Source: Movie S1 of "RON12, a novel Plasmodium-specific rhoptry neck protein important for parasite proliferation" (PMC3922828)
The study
The authors characterise RON12, a protein of the malaria parasite Plasmodium. They ask where it is in blood-stage parasites, where it goes when merozoites enter red blood cells, and whether parasites need it.

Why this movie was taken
To follow RON12 in living parasites rather than fixed ones. P. falciparum 3D7 parasites carry GFP fused to the C-terminus of their own RON12 (green). Mature schizonts were mixed with human erythrocytes and filmed on a heated stage. The single panel overlays GFP epifluorescence on DIC (grey). The 20 frames are about 3.9 s apart; the clock (min:s.ms) gives the time of the DIC image after schizont rupture, from 00:00.000 to 01:14.307. Each GFP image was taken about 2.3 s after its DIC image. Brightness and contrast were adjusted by hand for bleaching, and gamma was changed after frame 10, so green intensity cannot be compared across frames. Scale bar 2 µm. The text does not explain the white arrow.

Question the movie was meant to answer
Where is RON12-GFP in merozoites as they meet red blood cells, and does its position or signal change over time?

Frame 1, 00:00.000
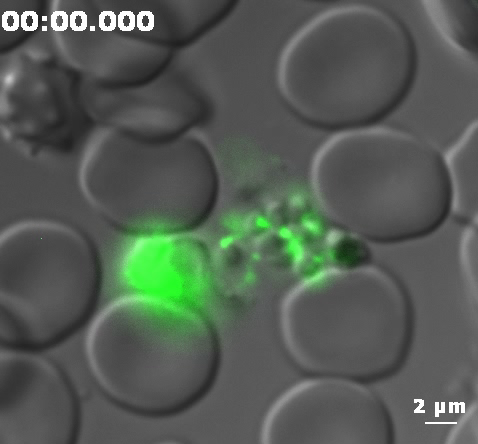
A *Plasmodium falciparum* schizont has just ruptured, freeing merozoites among uninfected erythrocytes. Each merozoite is a polarised cell about 1–2 µm long. From other work, its apical end carries micronemes and rhoptries: micronemal ligands help it grip and reorient, then rhoptry neck (RON) proteins are injected to build the moving junction through which an actin-myosin motor drives it in, usually within a minute or so. Rhoptry bulb contents help form the parasitophorous vacuole. RON12's name places it in the rhoptry neck, so the experiment asks whether RON12-GFP stays at the apex, travels with a junction or passes into the new vacuole.

At this moment the merozoites still lie clustered in the gap between several smooth, undeformed erythrocytes, and none is clearly invading. RON12-GFP sits in small, discrete spots rather than filling the cell bodies, as expected if it is stored in an apical organelle. The spots cannot be assigned securely to a pole, because merozoites may move in the 2.3 s between the DIC and GFP images. The compact dark body beside the cluster is probably the residual body with haemozoin left by the schizont. The intensely fluorescent neighbouring cell may be an unruptured schizont, although its saturated signal hides any internal detail.

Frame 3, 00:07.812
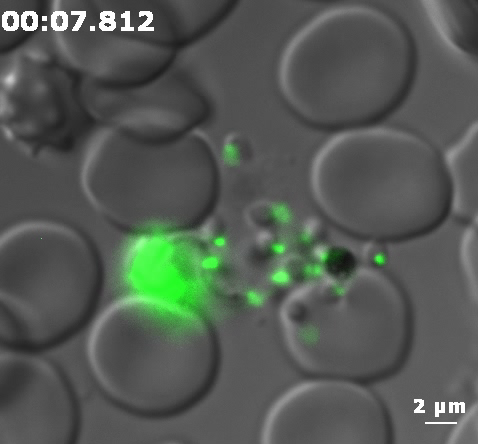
The freed merozoites are separating and making first contact with host cells. The tight cluster has loosened: one merozoite lies well apart beside an erythrocyte, and another has lodged between two erythrocytes just beyond the dark residual body. Egress probably supplied the initial scatter, with diffusion and adhesion now taking over.

The erythrocyte below the residual body has responded. Its smooth margin is now notched where merozoites touch it, and one merozoite lies over or under its edge. In other studies, such early deformation accompanies micronemal ligand binding and parasite actomyosin activity, before a RON-based junction forms; neither a junction nor entry is resolved here.

RON12-GFP now appears as compact, better separated foci, roughly one per distinguishable merozoite, which strengthens the case for storage in one organelle complex. The lodged merozoite's focus sits on its body; others are offset, probably because they moved before the GFP exposure. There is no clear evidence of secretion yet.

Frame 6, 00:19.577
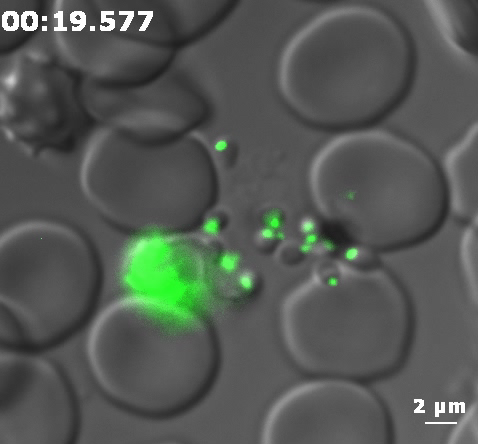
Two merozoites have now settled against the erythrocytes beside the residual body, and the hosts are bending around them. One sits in an indentation in the lower erythrocyte, whose membrane rises into a lip beside it. The merozoite that earlier overlay this cell's edge shifted rapidly and is no longer distinguishable there, so that contact was probably transient. The second merozoite remains wedged between two erythrocytes, and the upper one now bulges toward it. In other work, such deformation precedes internalisation and probably helps bring the apex to the membrane.

RON12-GFP is now more convincingly polar. The outlying merozoite has drifted toward an erythrocyte with its compact focus at the end nearer that cell, as in the frame just before. The indented merozoite's focus lies on its host-facing side, consistent with apical reorientation, although the GFP delay leaves some doubt. RON12 therefore appears still concentrated at the apex; neither a junction nor completed entry is visible.

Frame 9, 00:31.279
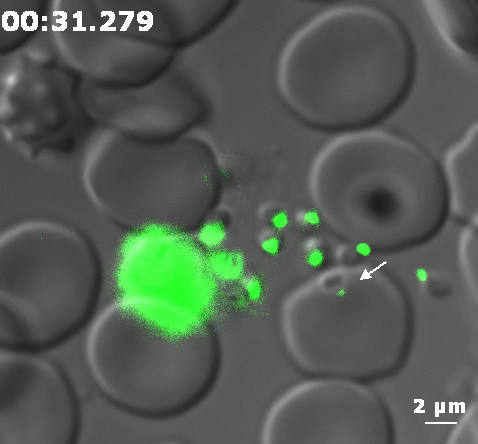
The merozoite indenting the lower erythrocyte is now probably being internalised. About 8 s ago it was a round body in the notch; it then narrowed to an oval, and the host's edge now arches over it as a continuous rim. In other work, narrowing accompanies passage through the moving junction and internalisation averages about 10 s (PMC4344246), which fits this pace, but tilt could also flatten its outline. The new arrow points close to this site.

Its RON12-GFP focus stayed on the inward side and now lies ahead of the body, deeper over the host, consistent with an apex leading entry, though the body may have advanced before the GFP exposure. The focus has roughly halved while staying compact, and appears several-fold to tenfold weaker than free merozoites' foci in the same frame. Its compactness beside a sharp body makes defocus a weaker explanation, and bleaching should dim the neighbours too, so RON12 is probably being released; display changes leave the amount uncertain. The outlying merozoite shows what defocus looks like: its signal blurred and nearly vanished as it touched its erythrocyte.

The merozoite wedged between two erythrocytes probably detached and drifted away, and another now occupies the gap, so that earlier attachment was not stable. The residual body floated over or under the upper erythrocyte.

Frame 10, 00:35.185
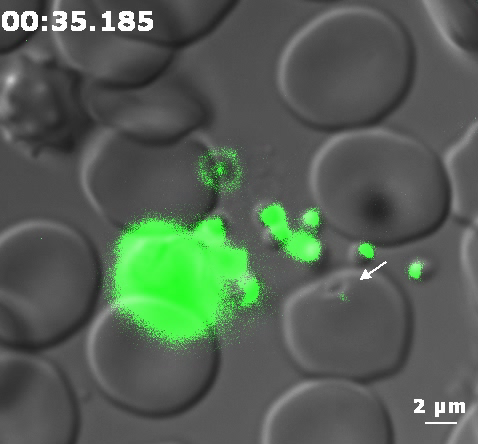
The invading merozoite has advanced a little further into its erythrocyte. Its flattened body sits about a third of a micrometre deeper and has lost contrast, and the host margin outside it stays continuous and is flattening back. Entry is probably nearing completion, but these frames cannot show whether the membrane has sealed behind it or whether part of the parasite simply lies under the rim.

RON12-GFP still leads, as a faint spot just ahead of the body. It has lost about another two-fifths of its signal without clearly spreading, although neighbouring merozoites' signals look larger, partly from display scaling and crowding. The drop continues the fading seen while the body was sharp, as expected if RON12 is leaving the apex for a junction or nascent vacuole. The body's own loss of contrast means that sinking out of focus may now contribute.

The merozoite touching the upper-left erythrocyte shows why that caution matters: its signal is a central point within a ring, the pattern of a defocused compact source, so its earlier fading was probably defocus, not secretion. Other free merozoites retain concentrated RON12-GFP.

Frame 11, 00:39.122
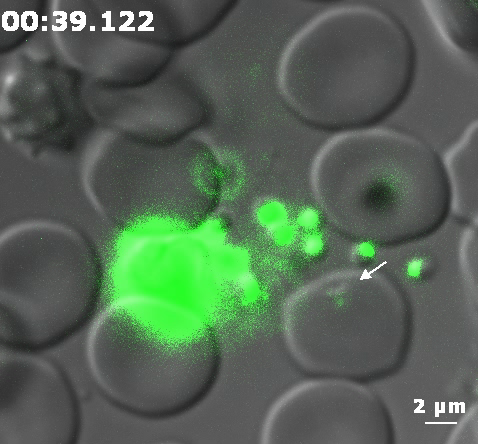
The invading merozoite is probably almost or fully inside its erythrocyte. Its dark, flattened outline has faded within this interval to a small pale trace beneath the rim, and the host margin above it runs smooth and unbroken. The membrane may be sealing behind the parasite, but a merozoite sinking out of focus would lose contrast in the same way.

RON12-GFP persists as a dim patch on the inward side of that trace, so some protein stays with the parasite. The patch looks broader, but the gamma changed at this frame and lifts faint signal everywhere, as the new haze around the schizont shows. Its spread therefore cannot be read as secretion, though it remains far weaker than the free merozoites' foci.

Those uninvaded merozoites still hold concentrated RON12-GFP. The merged group between the erythrocytes has loosened into four distinct spots, while the two to their right have barely moved. The ring at the upper-left erythrocyte has widened, consistent with that merozoite moving further out of focus.

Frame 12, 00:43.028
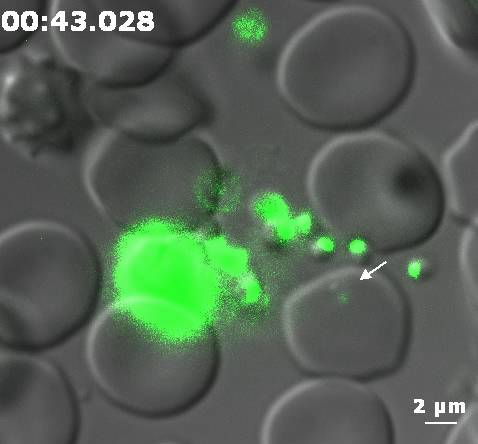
The invading merozoite has stayed inside or under its erythrocyte's rim, and active entry has probably ended. The last pale trace of its body has shrunk to a speck, while its RON12-GFP patch shifted by only about 0.2 µm. The host margin remains smooth and shows no spikes yet; in other studies, a recently invaded erythrocyte often relaxes and then crenates.

RON12-GFP still forms a faint patch just inward of the speck. Some protein therefore remains in place, at the apex or released into a new vacuole, which this resolution cannot separate. Secretion is the likeliest source of the early fading, which began while the body was sharp, but defocus and bleaching may now add to it.

The upper erythrocyte has begun to change shape: its lower margin shifted about 0.4 µm toward the merozoites as the gap's occupant moved along it. The residual body, still over or under this cell, jumped about 2 µm across it, so it is moving freely enough that the cell may have been pushed or tilted. The free merozoites keep compact foci. One left the loose group toward the gap, its focus at one end of a visible body. A defocused merozoite appeared in the fluid farther off. No entry is visible among them.

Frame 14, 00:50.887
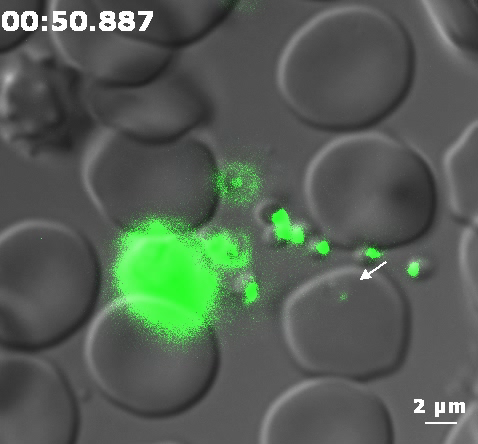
The invading merozoite has stopped advancing and is probably resting within its erythrocyte. Its RON12-GFP stays within about 0.1 µm of its earlier position for nearly 8 s, while the remaining pale trace of the body has all but vanished. The signal is now a small, faint point rather than a patch, and no weaker than just after entry, so the steep loss belonged to entry itself and a remnant persists. The earlier broadening is weak evidence for release into a vacuole. The host margin remains smooth, without crenation.

A free merozoite slid about 1 µm along the underside of the upper erythrocyte, its focus at the leading end of its body. That host's far margin drew in, narrowing the cell by about a third of a micrometre, so contact may be deforming it. The dark patch over the cell that faded and partly returned is probably the residual body going in and out of focus, because this cell had no such hollow before that body drifted there. No entry is visible.

The defocused merozoite at the upper-left erythrocyte drifted off by over 1 µm, so its contact was probably transient. In the loose group, a blurred signal sharpened as its body came into focus, showing that RON12-GFP remains compact in uninvaded merozoites.

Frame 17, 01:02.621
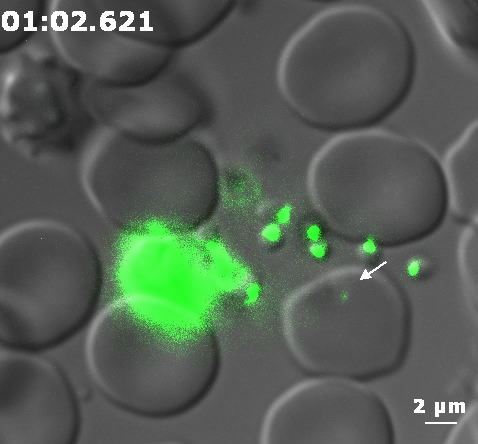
The upper erythrocyte is changing shape while merozoites stay at its lower edge. It became about half a micrometre wider, returning close to its original width, as its far margin moved back out. In other work, a working parasite actin-myosin motor is needed for strong host deformation (PMC4344246), so pulling on bound ligands is possible, but the cell may simply be tilting or nudged. The dark patch that passed from its far side to beside the attached merozoite and then toward the loose group is probably the residual body, out of focus; a similar dark shadow now lies around a merozoite at the cell's outer edge, where a dimple could not be.

The attached merozoite is probably turning its apex inward: its RON12-GFP shifted from one end of the body to the host-facing side and stayed there for the last two frames, tapering toward the membrane. It remains concentrated, with no visible entry. A second merozoite moved about 1 µm from the loose group to the same erythrocyte's edge.

In the invaded cell, RON12-GFP persists as a faint point within about 0.1 µm of its earlier place and about as strong, consistent with a parasite at rest. The host has not crenated. The ring beside the upper-left erythrocyte briefly sharpened, then faded, again showing focus changes rather than secretion.

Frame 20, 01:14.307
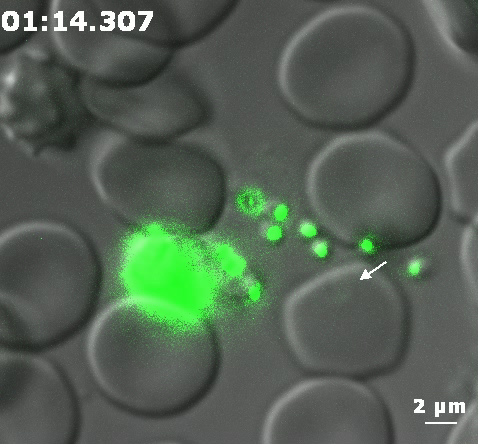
The invaded parasite has almost lost its detectable RON12-GFP. The faint point stayed in place and at full strength at first, fell by about half, and is now a barely visible haze, while uninvaded merozoites in the same frame keep compact foci. This late fall could be the remnant dispersing within the new vacuole. However, the halving came while the host's rim was still sharp, whereas the final drop coincides with a slight blur of that rim, so defocus probably adds to it; bleaching could also push a dim signal below detection, and near-saturated bright foci would hide similar loss. The host remains uncrenated.

The upper erythrocyte narrowed again by about a third of a micrometre and its lower margin shifted toward the attached merozoite, while the blurred dark patch, probably the residual body, moved about its lower side. The merozoite's RON12-GFP now lies just within the host's margin, smaller and rounder but still concentrated. It may be starting to indent the host, or simply overlie its edge; entry is not shown.

The blurred merozoite moved about 1 µm away from the upper-left erythrocyte, and its ring tightened around a central point. This supports refocusing of a retained compact store.

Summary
After schizont rupture, *P. falciparum* merozoites must grip an erythrocyte, turn the apex toward it and drive themselves in. From other work, rhoptry proteins released at the apex build the junction and help form the vacuole.

At 00:00 the merozoites were still clustered beside the residual body. By about 00:08 they were separating, and the erythrocyte next to that body was notched. At 00:19.577 one merozoite sat in an indentation with its RON12-GFP focus facing the host. Between about 00:23 and 00:31 its round body narrowed and the host's rim closed over it; by 00:39 it had faded beneath a smooth margin. This pace fits the roughly 10 s internalisation reported elsewhere (PMC4344246), although later sinking out of focus could look similar. Its RON12-GFP weakened steeply during entry, held as a faint, nearly stationary point to about 01:06, and was barely detectable at 01:14.307.

The other merozoites in view drifted or made contacts, some brief, without visible entry, and most kept compact foci. One stayed at the edge of the erythrocyte across the gap, whose outline shifted by about half a micrometre. The invaded host did not crenate.

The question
The movie answers partly. RON12-GFP is concentrated in compact spots, roughly one per distinguishable merozoite, and lies at the host-facing end during contact (clearest at 00:19.577). This supports an apical store, but no rhoptry marker identifies the organelle.

During probable entry the signal stays at the inward end and fades. Between 00:19.577 and 00:31 it fell by about half while remaining compact beside a sharp body, although the display was being brightened, and came to look several-fold to tenfold weaker than free merozoites' foci. Defocus or bleaching alone would not readily do this, so the fading fits release of RON12 during entry. A companion recording shows the same in a second merozoite: its focus faded about eightfold within 8 s at the host's edge while a nearby free merozoite's did not. Where the protein goes is not shown, since no vacuole outline or travelling junction ring is resolved. Display changes and saturation leave the amount uncertain, and the final disappearance at 01:14 partly coincides with focus loss.

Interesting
1. *An erythrocyte shifts its outline without visible entry.* The cell across the gap narrows, widens and narrows again by up to half a micrometre from about 00:43 to 01:14 while a merozoite stays at its edge. This could be stalled pre-entry pulling (low confidence). Tilt, or nudging by the residual body, which is probably the dark patch wandering over it, could do the same. Three-dimensional imaging with and without cytochalasin D, which blocks most strong deformation (PMC4344246), would test this.

2. *Most contacts do not become invasions.* Only one probable entry occurs, and several merozoites near or touching hosts stay outside. That is fairly certain for those in focus; the cause is not. Failed reorientation, weak ligand binding or refractory hosts could contribute. Scoring apex angle, calcium signals and outcome across many egress events would separate these.

3. *The invaded host stays smooth.* No crenation appears in the roughly 40 s after probable entry. In other films crenation began on average 31–38 s after entry and followed about three quarters of 3D7 invasions (PMC4344246), so its absence here is not strong evidence against entry. It may come later or not at all, or entry may have been incomplete (low confidence on which). Longer filming with a labelled erythrocyte membrane and a calcium dye would distinguish them.

